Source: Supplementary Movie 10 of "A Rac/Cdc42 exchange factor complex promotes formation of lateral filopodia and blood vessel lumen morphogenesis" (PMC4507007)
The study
The authors grow human umbilical vein endothelial cells (HUVEC) on a confluent layer of fibroblasts, where they assemble into tubules over days. They knock down Rho GTPases and their activators (GEFs) and examine tubule shape, cell protrusions and lumens.

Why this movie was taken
It shows a live tubule made by HUVEC depleted of DOCK4, a GEF for Rac1, using shRNA. A separate movie of EGFP-expressing HUVEC is the control. Filopodia were viewed by live confocal imaging of lentiviral EGFP, which fills the endothelial cells; here the signal is shown in grey. The fibroblasts carry no label. Imaging was about 7 days after seeding, as in the control movie. One panel; 1 frame per min for 15 min, with a printed clock. A scale bar is drawn, but its length is not given for the movie. Whether VEGF was added is not stated in the caption.

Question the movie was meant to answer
When DOCK4 is depleted, what protrusions are seen on the tubule, where are they, and how do they change over minutes?

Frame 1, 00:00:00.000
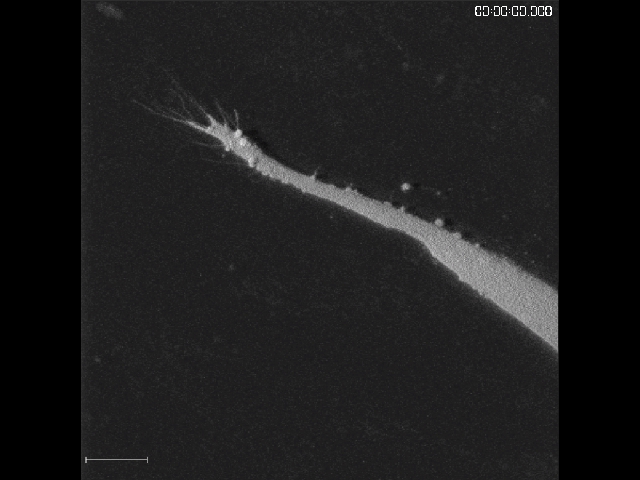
Endothelial cells have joined into a tubule on an unlabelled fibroblast layer, which in this type of co-culture supplies matrix and growth factors. Cytosolic EGFP fills the endothelial cells and any protrusion they push out, but does not mark junctions, so neither cell borders nor a lumen can be read here. Sprouts normally extend from a leading end whose filopodia, thin membrane fingers supported by bundled actin, probe the surroundings; filopodia can also arise from the flanks, where they may contact neighbouring tubules. Rac1, switched on by GEFs such as DOCK4, promotes branched actin assembly, and Cdc42 is more classically tied to filopodia. Depleting DOCK4 therefore asks which protrusions depend on this input, and where.

At the start, this tubule clearly still makes filopodia, concentrated at its tip: a fan of long, fine processes, some sharing a thicker base, spreads forward, with a few more just behind. The narrow shaft and the broader trunk carry only short stubs and one small spike, mostly along one flank. Rounded bodies near the tip and beside that flank could be blebs, shed fragments or debris. One frame cannot show turnover, and sparse flanks can be attributed to DOCK4 loss only by comparison with the control.

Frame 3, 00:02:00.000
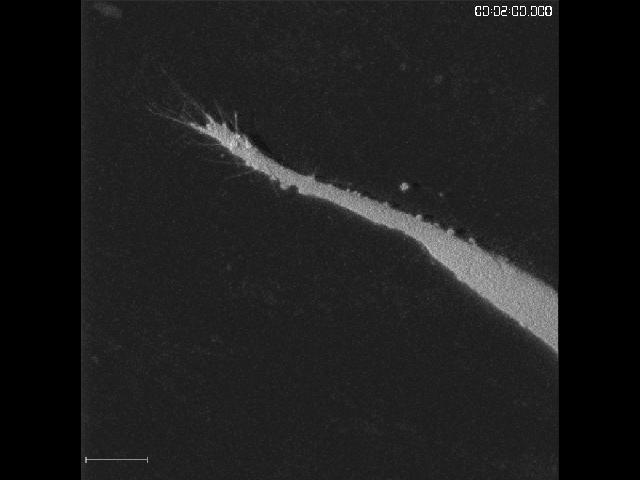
The tubule surface is remodelling within minutes, mostly by short-lived rounding. The knobs along the shaft and trunk swell, flatten and reappear elsewhere between minutes. The pair of beads behind the tip gives way to one, then to a lumpy cluster, while a bulge on the opposite flank of the shaft grows and becomes notched. This favours blebs among the earlier options for the attached bodies: pressure lifts membrane off the actin cortex, then actomyosin reassembles and pulls it back. The free body beside the shaft barely moves, so it is more likely a shed fragment or debris.

The cells also start filopodia on that opposite flank, well behind the fan. One appears at 1 min and by 2 min is about half as long again and leans more toward the tip; a shorter one joins it farther back. DOCK4-depleted flanks can therefore still initiate filopodia, although swinging into focus could help. The longest tip filopodia keep their reach for the first minute, then look shorter and fainter, by retraction or by leaving focus, and the small spike persists without elongating. Blebbing could reflect contractility less opposed by Rac1, but imaging stress could also cause it.

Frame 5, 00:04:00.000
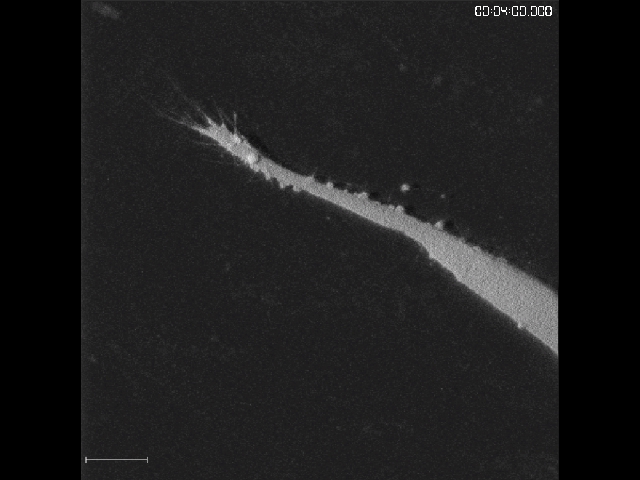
The tubule keeps blebbing along its flanks while its tip filopodia stay mostly in place. The knobs on the trunk flank seen at 2 min are gone a minute later. A large one then swells where shaft meets trunk and shrinks but is still there at 4 min, as others rise beside it. On the opposite shaft flank, the notched bulge resolves into a row of small lobes, and a fresh knob appears far back on the trunk. Lifetimes of a minute or two fit cortical blebs, which in other cells retract over 1–2 min (PMC4632591), although one-minute sampling may miss or merge cycles.

At the tip, thick-based processes and an upright spike persist, as expected if bundled actin supports them. The two new filopodia on the opposite flank do not last: the longer one is already shorter and fainter at 3 min, and by 4 min little of either remains, through retraction or loss of focus. Filopodia on the flank thus turn over almost as fast as the blebs here, while those at the tip are steadier. The fan shows no clear advance, and the small shaft spike still does not elongate. Whether such sparse, brief flank filopodia reflect DOCK4 loss needs the control.

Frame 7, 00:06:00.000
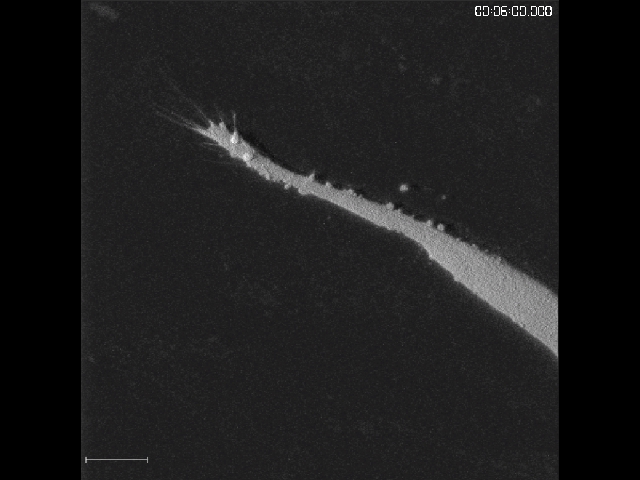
The endothelial cortex keeps failing and resealing at many points, and some blebs outlast others. The knob at the shaft-trunk junction has almost gone by 5 min, but one that rose beside it on the trunk at 4 min rounds up, is still there at 6 min and gains a neighbour. Either this bleb has outlasted the one to two minutes noted earlier, or a weak patch of membrane-cortex attachment blebs repeatedly; one-minute sampling cannot separate these. Elsewhere turnover is quick: the knob far back on the trunk fades and is gone by 6 min, and on the opposite shaft flank, separate beads at 5 min give way to low lobes and a broader bulge.

Blebbing also continues in the filopodial zone, where a rounded swelling sits at the base of the upright spike while the spike itself stands. The longest tip filopodia keep their reach, but some finer ones beside them shorten to stubs, so the tip is not entirely static. The shaft spike sharpens slightly without becoming a long filopodium.

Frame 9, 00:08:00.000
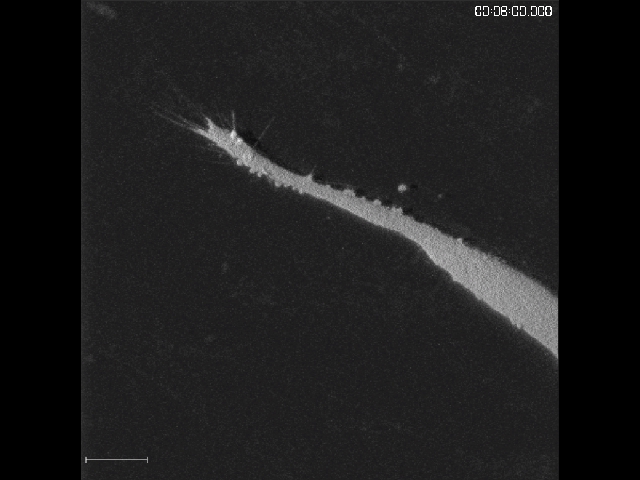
The tubule has now put out a filopodium from the same flank as the upright spike, close behind the tip, so new flank filopodia are not confined to the opposite side. Nothing is visible there at 6 min. A faint thread appears at 7 min between the upright spike and the small shaft spike, and by 8 min it is nearly twice as long and clearer. Such straight lengthening suggests a bundled-actin core growing at its tip, though swinging into focus could contribute. If it is growth, cells depleted of DOCK4 can still start filopodia here, perhaps through remaining DOCK4, other GEFs or Cdc42. The shaft spike also gains a short, fine thread by 8 min.

Blebbing continues: the long-lived trunk knob near the junction shrinks and is gone by 8 min, while one rises farther back on the same flank. Small knobs also return far back on the opposite trunk flank, where one stood at 4 min, so some cortical patches may be weaker than others. On the opposite shaft flank, rounded beads give way to smaller lobes nearer the tip. The trunk still shows no long filopodia.

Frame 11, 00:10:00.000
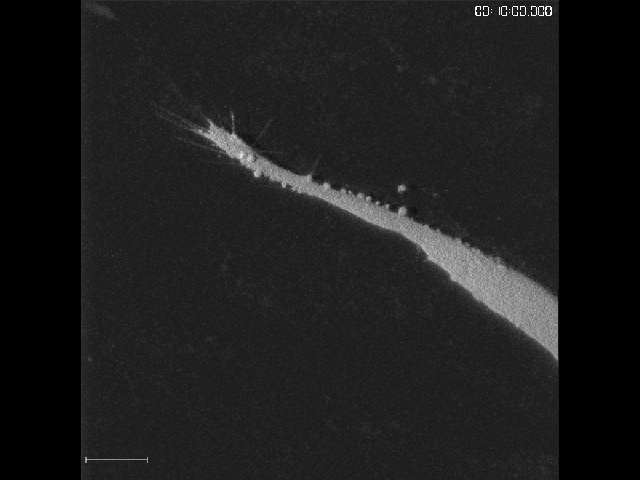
The endothelial cells now extend the shaft spike into a filopodium, farther back than the one behind the tip. The spike's fine thread is barely visible at 9 min, but by 10 min it is a straight process about twice as long as at 8 min, roughly a third of the scale bar. A site that carried only a stub for eight minutes can therefore still grow a filopodium with DOCK4 depleted, though few are seen along the flanks and none on the trunk. The one behind the tip keeps its length but looks fainter, and fine processes on the opposite flank near the tip become clearer; focus may contribute to both.

Blebbing intensifies along the shaft, where low lumps round up into a row of separate beads between the spike and the trunk. A large bleb swells again at the shaft-trunk junction, where one stood at 3–4 min, supporting the idea of weak membrane-cortex attachment there. By contrast, the blebs at the base of the upright spike enlarge, then disappear within a minute while the spike stands, so its support probably survives local cortical failure.

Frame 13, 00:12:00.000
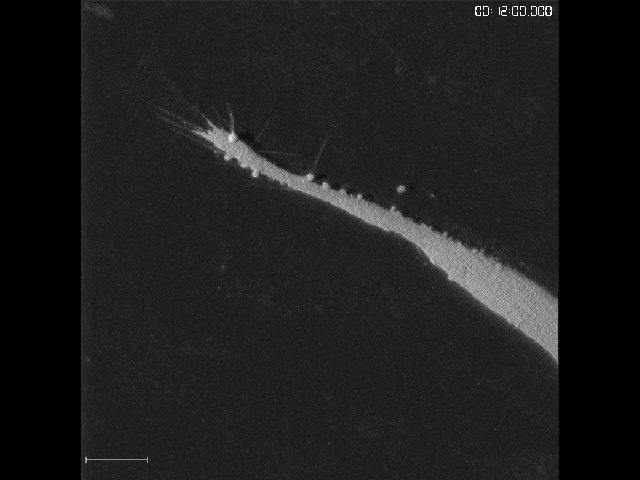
The endothelial cells keep lengthening the shaft filopodium, which doubles its 10 min length by 12 min, gaining about equally in each minute. Its straight shape and fixed base fit continued actin polymerisation at the far end. The flank filopodium nearer the tip shortens slightly, while another, lying almost along the shaft and barely visible at 10 min, becomes clear. A fainter one becomes visible almost along the opposite shaft flank, close to the cell edge. DOCK4-depleted cells can therefore sustain some flank filopodia over minutes, although the trunk still has no long ones.

Blebbing shifts as well: the crowded row on the shaft thins and the large bleb near the trunk is gone by 11 min, as fresh knobs rise on the trunk flank behind it and one on the opposite side. By 12 min only small knobs remain there. Near the tip, one bleb pair gives way to a single body and then disappears, while knobs stand out on the opposite flank. Blebs return at the base of the upright spike, which starts to lengthen, and one rounds up at the base of the growing filopodium; both processes persist, so local membrane detachment probably leaves their actin cores anchored.

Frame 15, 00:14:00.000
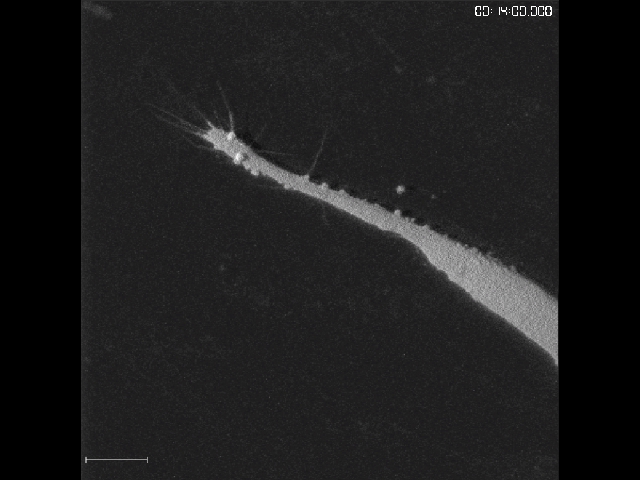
The endothelial cells now extend filopodia at several sites, including the opposite flank of the shaft. There, a faint, slightly kinked process stands out at 14 min where none was clear a minute earlier; rapid growth or swinging into focus could explain it. Near the tip, the upright spike lengthens by more than half, mostly in the first minute, so a process that looked merely persistent can restart growth, probably by renewed actin assembly at its end. The shaft filopodium gains only a little and now bends, as a thin flexible bundle can once its growth slows. The flank process nearest the tip fades, and the tip itself does not advance.

Blebs keep cycling: the one at the shaft filopodium's base shrinks while the process stands, a knob on the far trunk flank comes and goes, and a large cluster builds behind the tip. DOCK4-depleted cells thus retain flank filopodia on both sides, but whether fewer than normal still needs the control.

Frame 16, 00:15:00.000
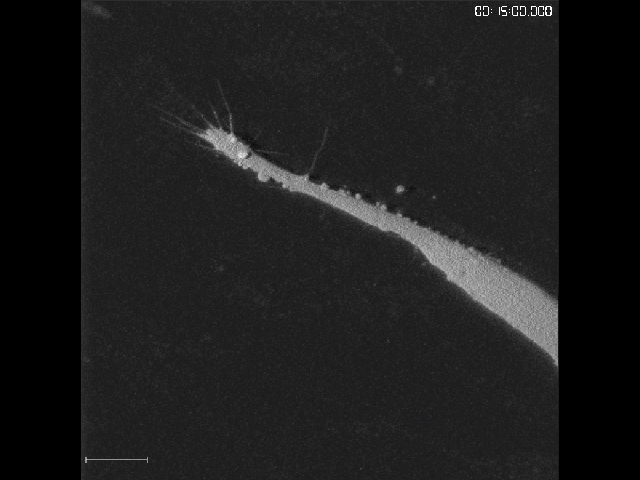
The tubule ends the recording with both protrusion types still active, but not equally stable. The kinked process on the opposite shaft flank is nearly gone after one minute, so it either collapsed quickly or left focus. The fainter process lying almost along that same flank is still present, so filopodia remain on both sides of the shaft. The long shaft filopodium gains slightly more length while staying bent, reaching about 0.8 of the scale bar, and the process lying along the other flank persists, suggesting better-supported actin bundles. The filopodium nearest the tip shrinks to a faint remnant.

At the tip, the upright spike holds its reach and a shorter neighbour becomes clearer, without advance of the tip itself. The bright cluster behind the tip rounds into a compact body, a large bleb swells on the opposite flank, and fresh beads rise along the shaft as the knob near the trunk shrinks.

Over 15 min, DOCK4-depleted cells keep a filopodial tip, a few shaft filopodia and constant blebbing, with no long trunk filopodia. The control must show which features reflect DOCK4 loss.

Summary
Endothelial cells in this tubule run two surface programmes. Filopodia, normally supported by bundled actin, probe the surroundings, while rounded blebs form where membrane probably lifts off the actin cortex under pressure and is then pulled back. At 0 min, DOCK4-depleted cells carry a fan of long filopodia at the tip, with stubs and one small spike on the shaft. The fan persists to 15 min, but its longest processes look shorter after the first minutes, through retraction or loss of focus, and the tip does not advance. Blebs swell and vanish throughout, often within a minute or two, mainly along the shaft and one trunk flank. Shaft filopodia are few: two brief ones at 1–3 min on one flank; one just behind the tip on the other, growing at 7–8 min and shrinking after 11 min; one from the pre-existing spike, growing from 9 min to about 0.8 of the scale bar; and one lying along each flank from about 10–11 min. The upright tip spike lengthens at 12–14 min. A kinked process, clear at 14 min, is nearly gone at 15 min.

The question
DOCK4-depleted cells keep filopodia at the tip in every frame but have few on the flanks, with blebs there throughout. Tip filopodia mostly last many minutes; flank ones last from about two minutes to more than five. The control movie differs plainly: long filopodia extend and retract along both sides of its shaft in every frame. About 15 per frame reach 0.3 of the scale bar from the flank, against none to four here along a somewhat longer flank. This fits loss of most lateral filopodia with tip filopodia spared; other work credits DOCK4 and the Cdc42 GEF DOCK9 with lateral filopodia in endothelial cells (PMC11102446). Bareness of the broad trunk is less telling, because the control's farthest trunk has few too. These are single tubules, the control is displayed brighter, and residual DOCK4 is unknown.

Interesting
First, blebbing continues for all 15 min and recurs at some sites: the shaft-trunk junction (3–4 and 9–10 min) and far back on the trunk (4, 8, 13 min). Control flanks look smoother between their filopodia, but swollen filopodial bases make blebs hard to count there. The cause could be contractility less opposed by Rac1, or stress from light or shRNA delivery. Count blebs with a membrane marker in control, non-targeting shRNA and DOCK4-rescued tubules, vary light dose, and inhibit ROCK or myosin II.

Second, filopodia stand while blebs come and go at their bases (upright spike, 8–12 min; shaft filopodium, 12–15 min). Their actin cores may stay anchored when nearby cortex detaches. The coincidence is clear, but the mechanism is a guess. Image F-actin, membrane and ezrin together at seconds per frame.

Third, the two longest late extensions start from existing spikes: the shaft spike after some 8 min as a stub, and the upright spike at 12 min. Other flank filopodia arise where no spike was visible, so priming is not required. Spikes may hold formins or Ena/VASP; I am moderately sure of the timing, as focus may contribute. Z-stacks with tagged VASP or formin, plus Cdc42 or formin inhibition, would test this.

